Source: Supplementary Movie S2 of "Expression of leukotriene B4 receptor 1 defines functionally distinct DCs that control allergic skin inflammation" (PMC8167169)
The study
The authors stain mouse dendritic cells with an antibody against BLT1, sort them into cells with high surface BLT1 (BLT1 hi) and cells with low or no BLT1 (BLT1 lo), and compare how the two groups behave, including in chemotaxis assays and in a skin inflammation model.

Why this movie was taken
It is one of a pair (S1 and S2) testing the two groups against LTB4. From the order in the text, this one is most likely BLT1 lo cells; the caption does not say so. The cells were grown from mouse bone marrow with GM-CSF. They were placed in the bottom chamber of a TAXIScan optical device, and 100 nM LTB4 was added to the head chamber to form a gradient; the head chamber is presumably at the top of the frame. Phase-contrast, single panel, no fluorescent marker. The methods give 10 s intervals for 10 min, but the file has 162 frames, so the timing is unsure. No scale or clock is given.

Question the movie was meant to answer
Do these cells move when LTB4 is supplied from one side, and if so, how fast, how straight and in which direction?

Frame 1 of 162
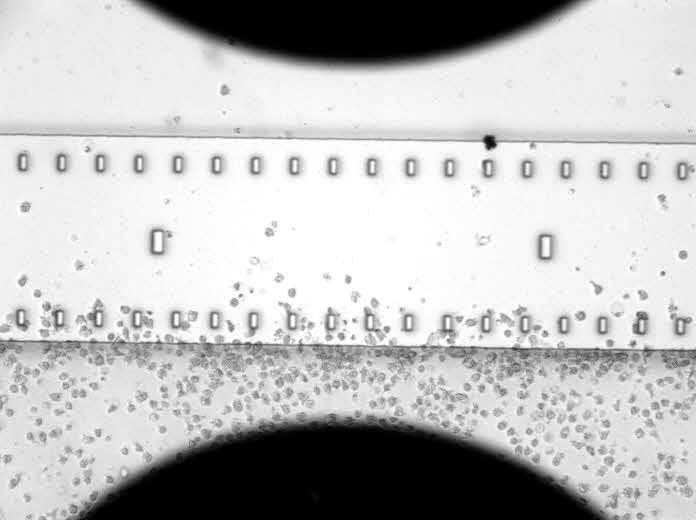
These are mouse dendritic cells grown from bone marrow with GM-CSF, antigen-presenting cells that crawl by pushing out actin-rich protrusions at the front and contracting at the rear. In leukocytes generally, LTB4 binds the G-protein-coupled receptor BLT1, and Gi signalling through PI3K and Rac biases actin assembly toward the side with more ligand. A cell with little surface BLT1 should sense that slope poorly, and this population is probably BLT1 lo, though the caption does not confirm it. The test is whether cells leave the loading chamber, cross the shallow pillared terrace and head for the presumed LTB4 source on the far side.

At the start, most cells sit in the loading chamber, densest against the terrace edge. Several dozen already lie among the first row of pillars, a few are in mid-terrace, and only scattered cells or debris lie near the source. Those advance cells were probably carried in during loading, although earlier crawling cannot be excluded, so they are the baseline and not evidence of chemotaxis. Most cells look rounded with rough, ruffled outlines; a few are irregular or drawn out, but they share no obvious front facing the source. One frame cannot show movement, and the gradient itself is invisible here.

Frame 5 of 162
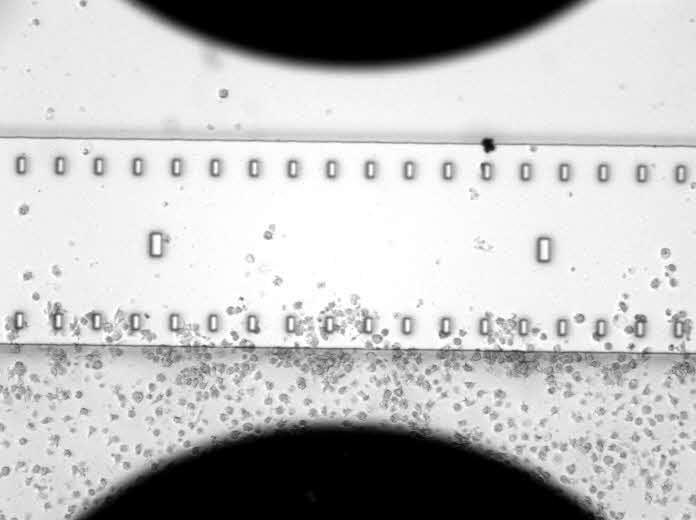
The cells are moving quickly but mainly toward each other, with little sign of an advance up the LTB4 gradient. The nearly continuous band along the loading-chamber edge has broken into patches, and clumps have built up among the first pillars as neighbours gather and some cells probably cross the edge. A pair just ahead of the pillars came together, slipped back slightly and ended up bordering one of these clumps. Beyond the first row, mid-terrace stays sparse: a few cells regroup on one flank, but no front moves toward the source.

GM-CSF-grown dendritic cells commonly stick together through adhesion molecules such as integrins, which could hold these clumps. Random crawling could bring cells into contact, as could attractants the cells release themselves. Residual flow or loose attachment could also carry cells, especially in the chamber. The displacements therefore show mobility but not yet LTB4 sensing, and the uncertain frame interval rules out a reliable speed.

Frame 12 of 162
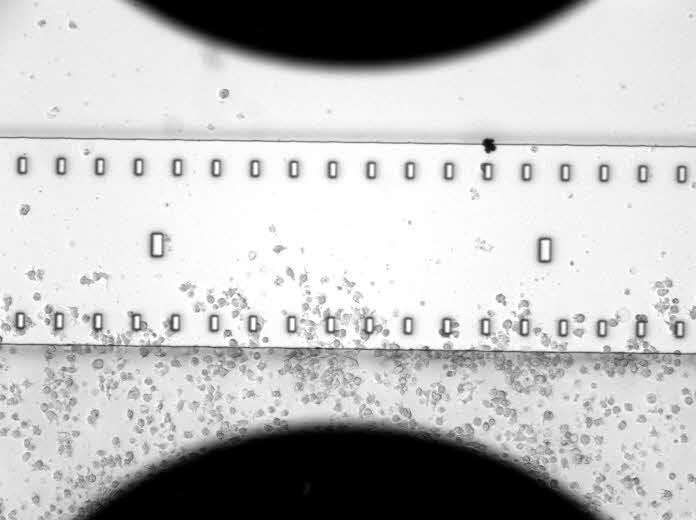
The cells now make a net advance onto the terrace, which weakens my earlier emphasis on mere gathering. Dozens have passed the first pillars in a ragged front, strongest in the centre and just to one side of it, and several are drawn out or pointed, as crawling cells often are. The clumps among the pillars loosen as members move ahead, so their adhesion is readily reversible.

Direction is still mixed. On one flank, the foremost cells fall back while others come forward, and they merge into a larger cluster. In mid-terrace, one of a pair slips back and elongates. Meanwhile small, loose bodies drift in straight lines toward the source at about 11 µm per frame, if the terrace is the standard 260 µm TAXIScan channel [PMC5374612]. A slow flow therefore probably crosses the terrace; attached cells resist it, and those moving back against it must be crawling.

LTB4 sensing through residual BLT1 could drive the advance, but random spreading from a crowded chamber, helped by this flow, would also send cells this way. Locally released attractants or chance contact could explain the convergence. If these are BLT1 lo cells, they are clearly not immobile.

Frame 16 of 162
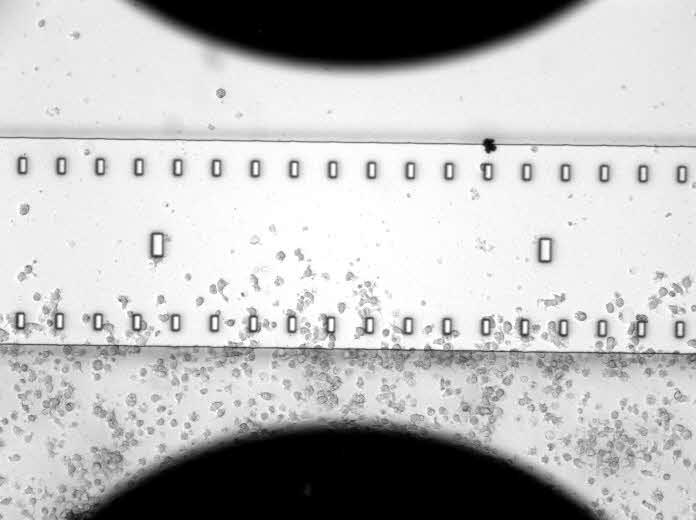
On the terrace the cells extend their advance, while in the loading chamber they gather. Deep in that chamber on one side, scattered cells converge over a few frames into a large, loose aggregate and leave sparser ground beside it, although this site lies well away from the presumed source. Other chamber cells regroup into patches and columns. Such focal gathering probably reflects attractants released by the cells themselves, then held by adhesion. In neutrophils, LTB4 relays swarming this way [PMC10393954], but low-BLT1 cells would more likely need another signal. Local convection in the deeper chamber remains possible.

In the centre, the front spreads upward and thins out, with roughly ten cells now well beyond the first pillars where there were about six, though few have reached mid-terrace. Just past the pillars on one side, neighbours shift sideways, and an irregular, drawn-out group forms across the gradient. A nearby flank cluster loosens, its members spreading mainly sideways. Shape changes and mixed directions still fit active crawling, with weak gradient guidance at most.

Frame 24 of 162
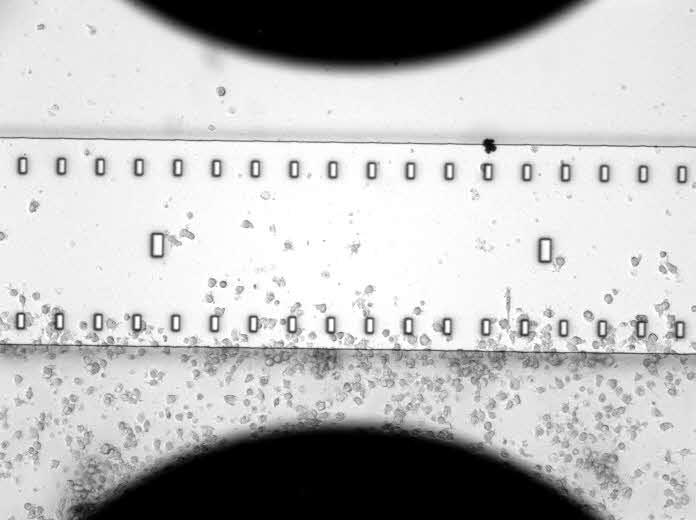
A minority of cells now make persistent runs up the presumed LTB4 gradient, while the population as a whole still does not follow. The irregular group just past the pillars on one side resolves into a compact cell that climbs steadily to the mid-terrace pillar. A neighbour stretches into a long, thin shape along the gradient axis, its tip ahead and its rear still near the first pillars, as if protrusion outpaces rear release. Several cells on both flanks also reach mid-terrace.

The central front thins instead: a few leaders move on, but its clusters break up and many cells remain near the pillars. This spread suggests uneven responsiveness, probably from residual BLT1 in some cells, although persistent random walking could produce a few such leaders.

In the chamber, the large aggregate loosens and shrinks, its remnant lying farther from the terrace, while a second builds up deep on the opposite side and other groups pack against the terrace edge. Gathering therefore moves from place to place; short-lived local attractants could explain it, but chamber convection remains possible.

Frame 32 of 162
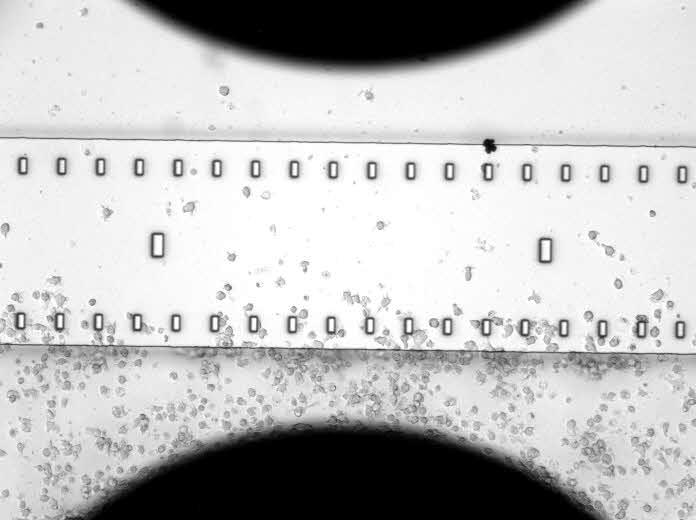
The leading cells keep crawling, and several gain height, but they soon turn or separate. The highest central leader climbs steadily almost to the source-side pillars, and another central cell edges upward well past the middle. A pair that passes the mid-terrace pillar on the other flank splits: one member moves sideways and the other swings away across the gradient and begins to descend.

The long, thin cell first releases its rear and shortens, as contraction catches up with protrusion, then veers sideways and gains little more ground. The climber beside the other mid-terrace pillar passes it, turns across the gradient, briefly touches a neighbour coming the other way, and the two separate again. On that flank a drawn-out cell reverses back toward the first pillars and another stalls. A small, round body there rises steadily and straight, more like the drifting debris than a crawling cell.

Opposite turns by neighbours suggest that internally generated polarity often overrides LTB4 sensing, as expected if BLT1 is scarce. A shallow or unstable gradient could do the same.

In the loading chamber, one deep aggregate disperses while another persists. On the source side, a cell appears at the chamber opening and moves toward the terrace, against the drift and so probably by crawling.

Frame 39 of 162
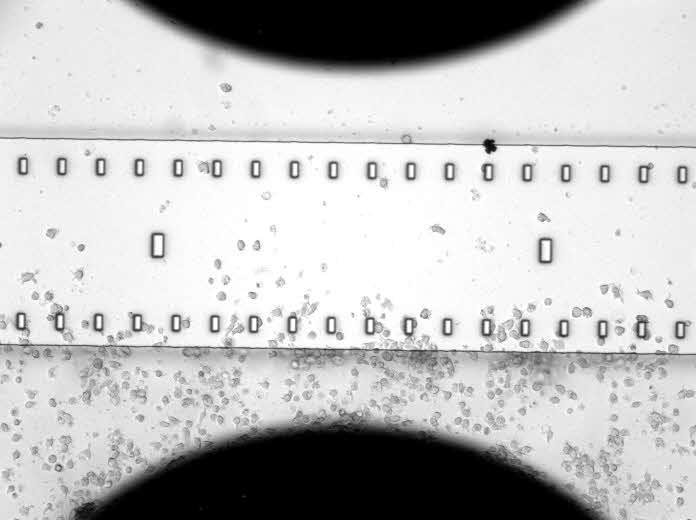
A few cells now complete the climb across the terrace, while others that had led turn back. Two reach the row of pillars nearest the presumed LTB4 source, one central and one to the side; the latter is the member of the split pair that had moved sideways. The small, round body gets there too, still rising straight as if carried. An elongated cell climbs obliquely, and the cell beside the mid-terrace pillar first moves sideways, then turns up past it.

Their neighbours contradict any shared response. The central leader that was closest to the source-side pillars stops, reverses and drops back to mid-terrace. Two cells that started beside the mid-terrace climber fall toward the first pillars, one spreading irregularly. On the source side, a cell crawls to the terrace edge and stops there, rounding up.

The cells that descend do so against the slow drift, so their movement is active, and it fits persistent crawling with perhaps weak LTB4 guidance in cells retaining some BLT1. A persistent random walk could also carry a few cells across.

Most terrace cells stay near the first pillars, where one clump loosens into separate cells. Chamber aggregates keep dispersing and regrouping, so gathering there remains reversible.

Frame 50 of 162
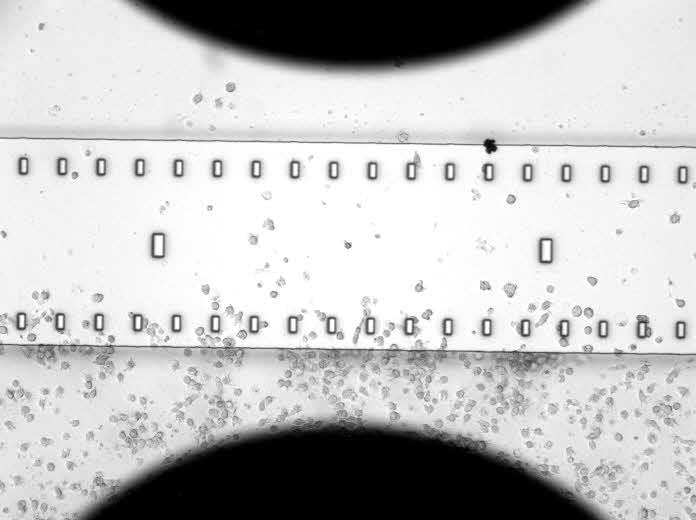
A few cells now climb the whole terrace, and one goes further: the cell at the pillars nearest the presumed LTB4 source crosses the edge and enters the source chamber. On one flank, two cells rise from just beyond the first pillars to well past the middle. Such sustained runs make some LTB4 guidance more plausible, probably through residual BLT1, although persistent random crawling remains possible. Two small, round bodies also rise in straight lines, one reaching the source-side pillars and the other crossing the edge and coming to rest just inside. Their steady pace matches the debris, so the flow probably carries them.

Other cells do not follow. The elongated cell that had climbed obliquely falls back toward the first pillars, against the flow. The central leader passes the source-side pillars, comes close to the edge, then shifts sideways and stretches to a point. The rounded cell waiting at the edge on the source side stays there. A touching pair beside the first pillars stays put while neighbours pass, probably held by firm adhesion.

Behind them, cells leave the first-row clumps singly but advance only a short way. In the loading chamber, a tight aggregate forms and disperses within a few frames, too briefly for firm adhesion.

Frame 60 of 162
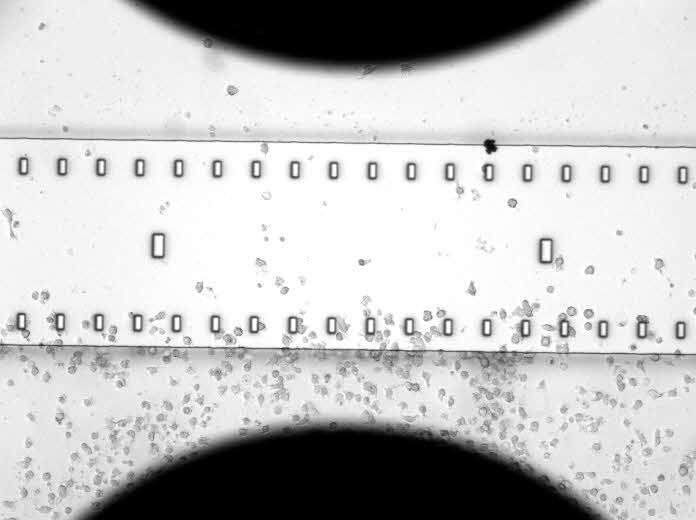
The cells diverge further: two go deep into the presumed LTB4 source, one comes out of it, and most terrace leaders stop climbing. The cell that had just crossed the source-side edge crawls on to the far opening. The cell that had waited at that edge turns round and crawls back to the opening it came from. A third, close to a rounded neighbour that barely moves, travels the other way and crosses the edge onto the terrace by the end. Entry into high LTB4 is therefore not a one-way response, and guidance looks weak even there, although desensitization or a fading gradient could also release such a cell.

Other leaders lose ground. The central one crawls sideways along the source-side pillars and slips back, and on one flank two climbers reverse to mid-terrace or below. Two cells ahead of the first pillars meet, stretch and drop back into a cluster. These reversals run against the drift that still carries small, loose bodies toward the source, so they are active and suggest internal polarity that LTB4 steers only weakly.

Among the first pillars, a long, thin cell extends and then retracts, probably by actomyosin contraction. The terrace now holds roughly 45 cells, down from about 70 around frames 15 to 34. A loading-chamber patch tightens at the edge and loosens into a column, so gathering remains transient.

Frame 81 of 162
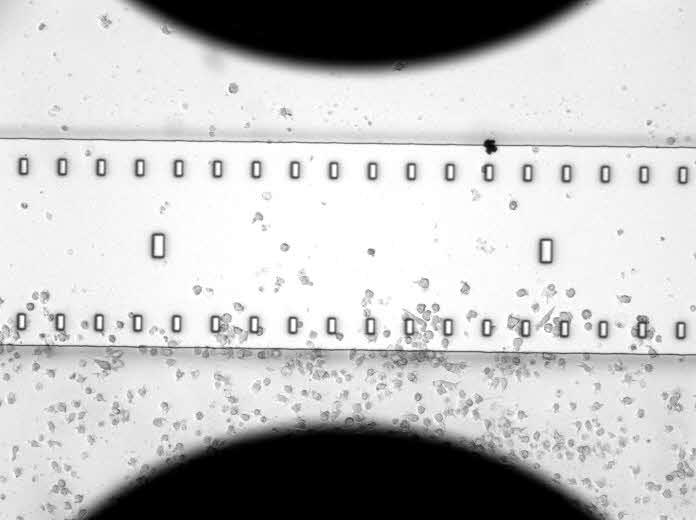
The dendritic cells keep crawling and keep losing the ground they gain, so the population makes no net advance up the presumed LTB4 gradient. The cell that had just left the source chamber lingers among the source-side pillars, then descends to mid-terrace. In the source chamber, another travels from the far opening back toward the terrace, and a third, on one flank, crawls down to the terrace edge. This weakens my reading of source entry as a sign of guidance, because cells that reach the source need not stay.

The central leader drops from the source-side pillars to below mid-terrace, and the leaders around mid-terrace on one flank give way to cells lying nearer the first pillars. A few others climb again near the centre and one side. The descents run against the slow flow that carries debris toward the source, so they are active. Such turnover fits persistent random crawling, or LTB4 sensing too weak, probably from scarce BLT1, to stabilise a front.

Behind them, cells gather in a central clump straddling the terrace edge. Two become long and spindle-shaped among the first pillars, probably protruding faster than their rears release. The chamber column disperses, so its adhesions remain transient.

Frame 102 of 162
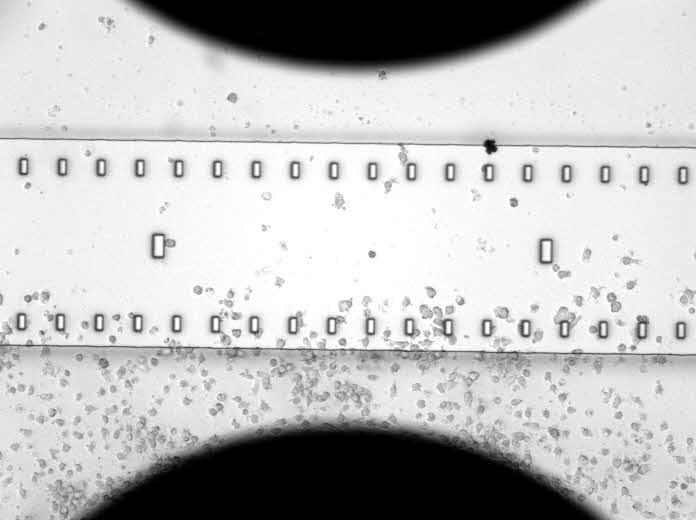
The cells send a fresh group up the terrace on one flank while others cross it the opposite way, so motility is strong but guidance still looks weak. The cluster around the first pillars loosens on that flank, and several members, some tapered, climb to about mid-terrace. The two spindle-shaped cells shorten early on, probably as myosin contraction frees their rears.

The clearest evidence against strong attraction comes from the source side, where three cells cross back onto the terrace. The one returning from the far opening crosses, stretches at the edge, drops below the pillars and moves sideways. The one already at the edge on one flank crosses and descends beyond mid-terrace, more than 100 µm in about a dozen frames if the channel is the standard 260 µm. The third crosses last, as a terrace cell climbs toward it. A nearby rounded cell barely moves. Another climber reaches the source-side pillars, then turns and descends to the mid-terrace pillar.

These cells travel against the drift of loose debris, so flow cannot have carried them. Cells leaving the highest LTB4 fit scarce BLT1, although receptor desensitization or a decaying gradient could do the same.

In the loading chamber, edge patches disperse and a looser central aggregate forms.

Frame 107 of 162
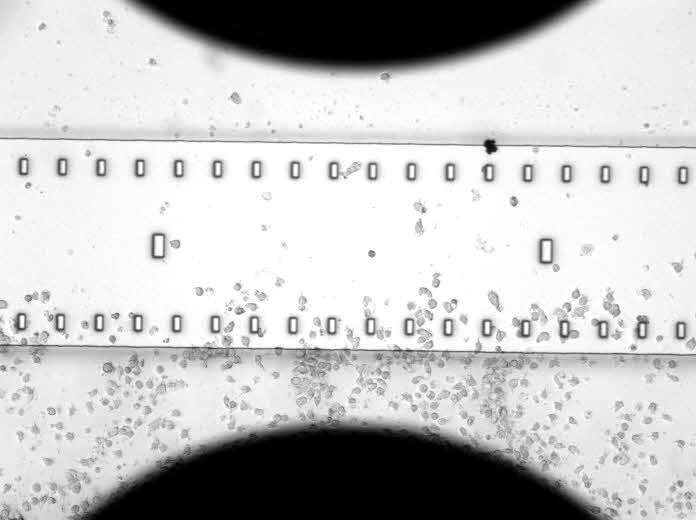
Near the presumed LTB4 source, the cells pass one another in opposite directions, which shows good motility but no shared heading. The cell that has just left the source chamber meets the terrace climber at the source-side pillars. The climber then reverses, and the two descend together into the upper terrace, one just ahead of the other. At the same time the cell that had left the source earlier and wandered sideways turns round, climbs back between the pillars and stretches out toward the source. The descending pair move in step, possibly through contact or a short-range signal, though they could simply share a path. One cell reversing its climb while another reverses its descent strengthens the case for weak LTB4 steering, probably from scarce BLT1; desensitization or a fading gradient still fits.

Ahead of the first pillars, a central cluster strings out and gains a little ground, while the opposite flank's foremost cells shift sideways or fall back, so no common front forms.

In the loading chamber, the deep corner aggregate disperses and the central one reorganizes as cells gather into two loose columns leading from the terrace edge. Local attractants or convection could both produce this.

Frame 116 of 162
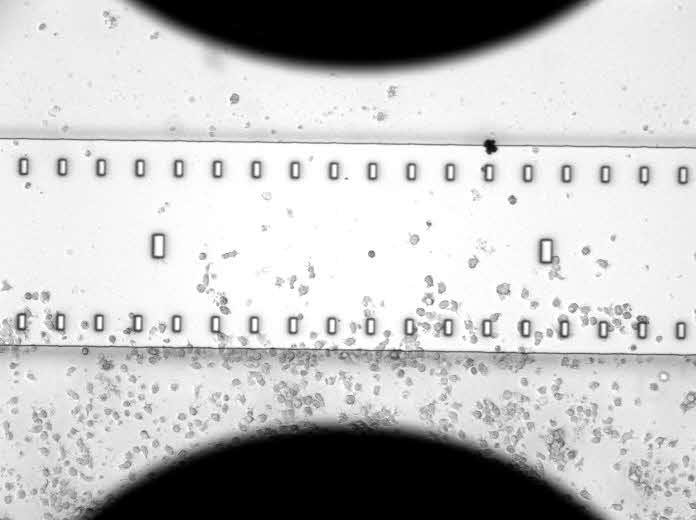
The cells renew their climb in small numbers, and one enters the presumed LTB4 source, so my last note leaned too heavily on the retreat there. The cell that had left the source, wandered across the upper terrace and stretched at the pillars now crosses the edge again within a few frames, rounds up and crawls on slowly. One cell has thus gone out of the source and back in, so its heading is not fixed by the gradient. Meanwhile a cell at the far opening creeps away from it toward the terrace, and the descending pair separates: one drops quickly toward mid-terrace while the other lags and elongates. Opposite headings at different speeds again fit individual crawling with, at most, weak guidance, probably from scarce BLT1.

On one flank, several cells leave the first-row cluster and reach mid-terrace in a loose file, perhaps following one another's cues or simply sharing a path. On the other, a broad, ruffled cell gains little ground, as if competing protrusions prevent a stable front.

In the loading chamber, the two columns disperse and a compact aggregate forms deeper on one side, so gathering stays local and short-lived.

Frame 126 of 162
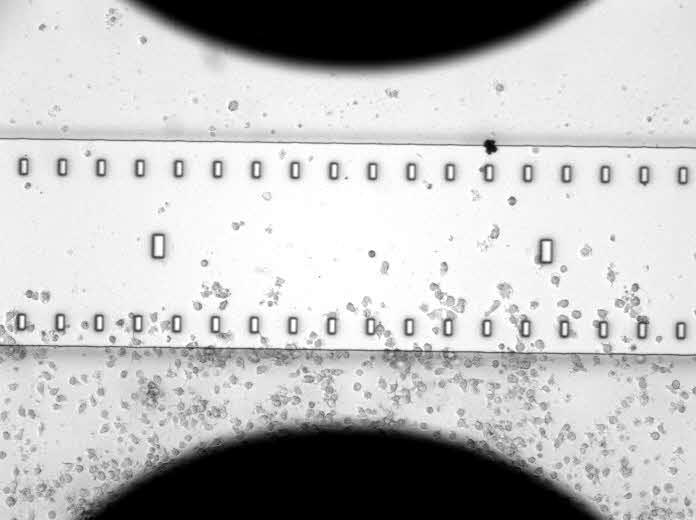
The cells keep crawling vigorously, but the leaders turn or fall back as often as they climb, so no front forms toward the presumed LTB4 source. The loose file on one flank does not become a sustained run: a few members hold near mid-terrace while others collect nearer the first pillars. On the other flank, leaders also draw back into a cluster. Of the upper-terrace cells, one slides mainly sideways and another moves sideways and then drops below mid-terrace. A small, dark, round body it had carried has come free and rises toward the source, probably carried by the flow, so its opposite heading says nothing about guidance.

Near the centre, a climbing cell stalls, flattens, stretches across the gradient and then compacts, probably because competing protrusions broke its polarity. Behind it, several cells press together and then string out again, so their adhesion is brief. In the source chamber, the re-entered cell travels mainly sideways, gaining only a little depth. This fits weak LTB4 steering, although a fading gradient would look similar.

In the loading chamber, one aggregate enlarges and disperses, while another on the opposite side lasts most of the interval, so gathering is not always short-lived.

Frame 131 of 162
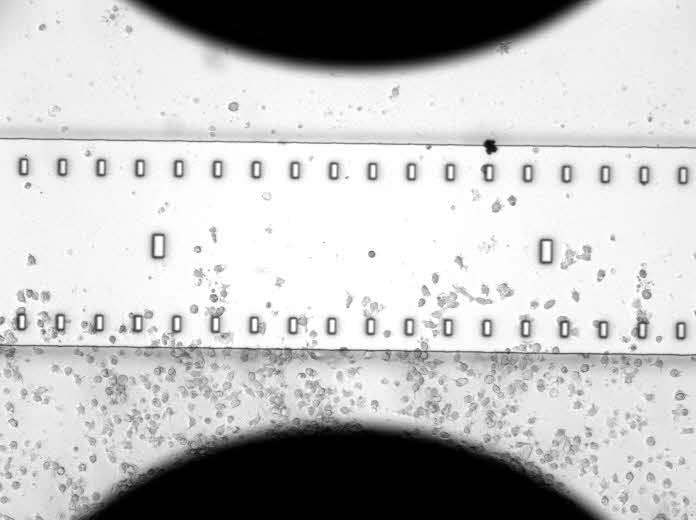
The cells make another burst of climbing, and part of it is lost within a few frames. On one flank, the cluster ahead of the first pillars climbs quickly toward mid-terrace while a higher cell descends to meet it. The group then strings out: a tapered leader moves on, but several members end up nearer the first pillars. Neighbour contact or short-range signals may carry these cells together more than LTB4 does, though low adhesion lets them separate.

The upper cells look more gradient-directed. One climbs toward the source-side pillars, and in the source chamber another crawls steadily to the far opening while a neighbour stretches but barely moves. This qualifies my last note's emphasis on turning back, but so few runs could still arise from persistent random crawling.

On the central flank, several cells elongate obliquely or across the gradient, so polarity is strong but poorly aligned, as scarce BLT1 would predict. In the loading chamber, one aggregate persists but shifts sideways as cells regroup around it.

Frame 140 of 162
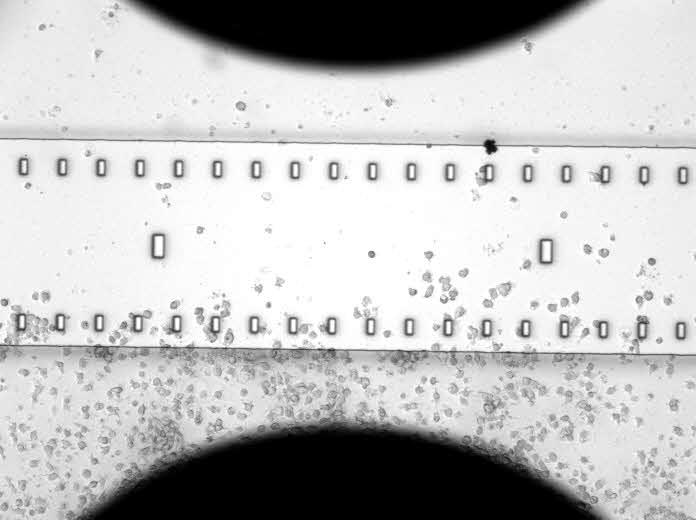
The cells separate into a few persistent climbers and a larger group that falls back, so mixed behaviour continues without a common front. On one flank, a tapered leader rises obliquely past the mid-terrace pillar and comes close to the source-side pillars, while its rounded companion gains only a little. On the other flank a second cell passes its mid-terrace pillar and also reaches that row, and the upper cell seen climbing earlier now moves among those pillars. Three cells in one interval is the largest group yet to climb so high.

Most members of the cluster below the tapered leader drop back among the first pillars. One climbs briefly, then descends sideways toward an irregular cell that stays put. The leader going on alone weakens my suggestion that contact was carrying the group.

Near the centre, oblique, elongated cells become compact ovals, probably as fronts retract and rears contract, and one leads modestly. In the source chamber, the cell at the far opening moves sideways along it instead of retreating. Rare residual BLT1 signalling or persistent random crawling could explain such runs.

In the loading chamber, an aggregate builds near the opening, shifts toward the terrace and loosens as another forms to one side; local attractants or convection remain possible.

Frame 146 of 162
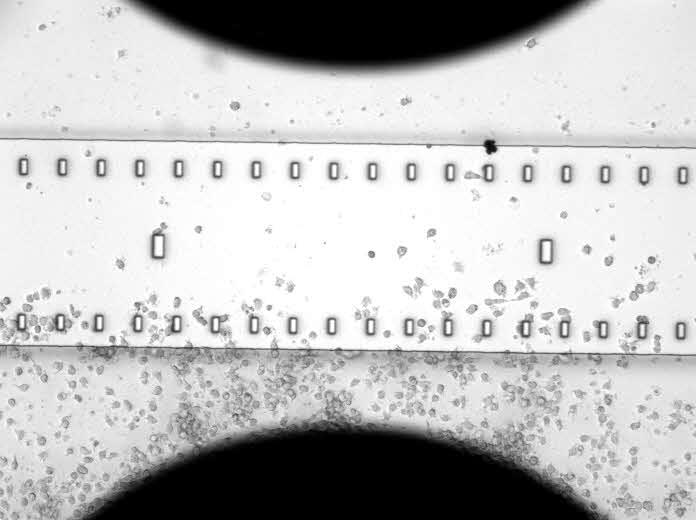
The cells that had climbed highest now part ways: one completes the crossing into the presumed LTB4 source and another turns back. On one flank, the climber that had reached the source-side pillars moves obliquely past them and crosses just inside the source chamber. On the opposite flank, the tapered leader reverses close to those pillars, descends, stretches across the gradient and comes to rest against the mid-terrace pillar, just as a fresh cell climbs toward it from the first pillars. Its rounded former companion hardly shifts. The third of the high cells flattens beside a pillar. One crossing makes weak guidance through residual BLT1 somewhat more plausible, but the matching reversal is what persistent random crawlers would also show.

Two central cells gain ground, yet nearby cells gather sideways and one becomes a long spindle across the gradient. Such polarity is strong but poorly aligned. In the source chamber, the cell that had followed the far opening comes out along it and returns.

In the loading chamber, one aggregate lasts throughout, shifts toward the centre and terrace and compacts, while others form along the opening. Lasting local attractants could hold it, though convection remains possible.

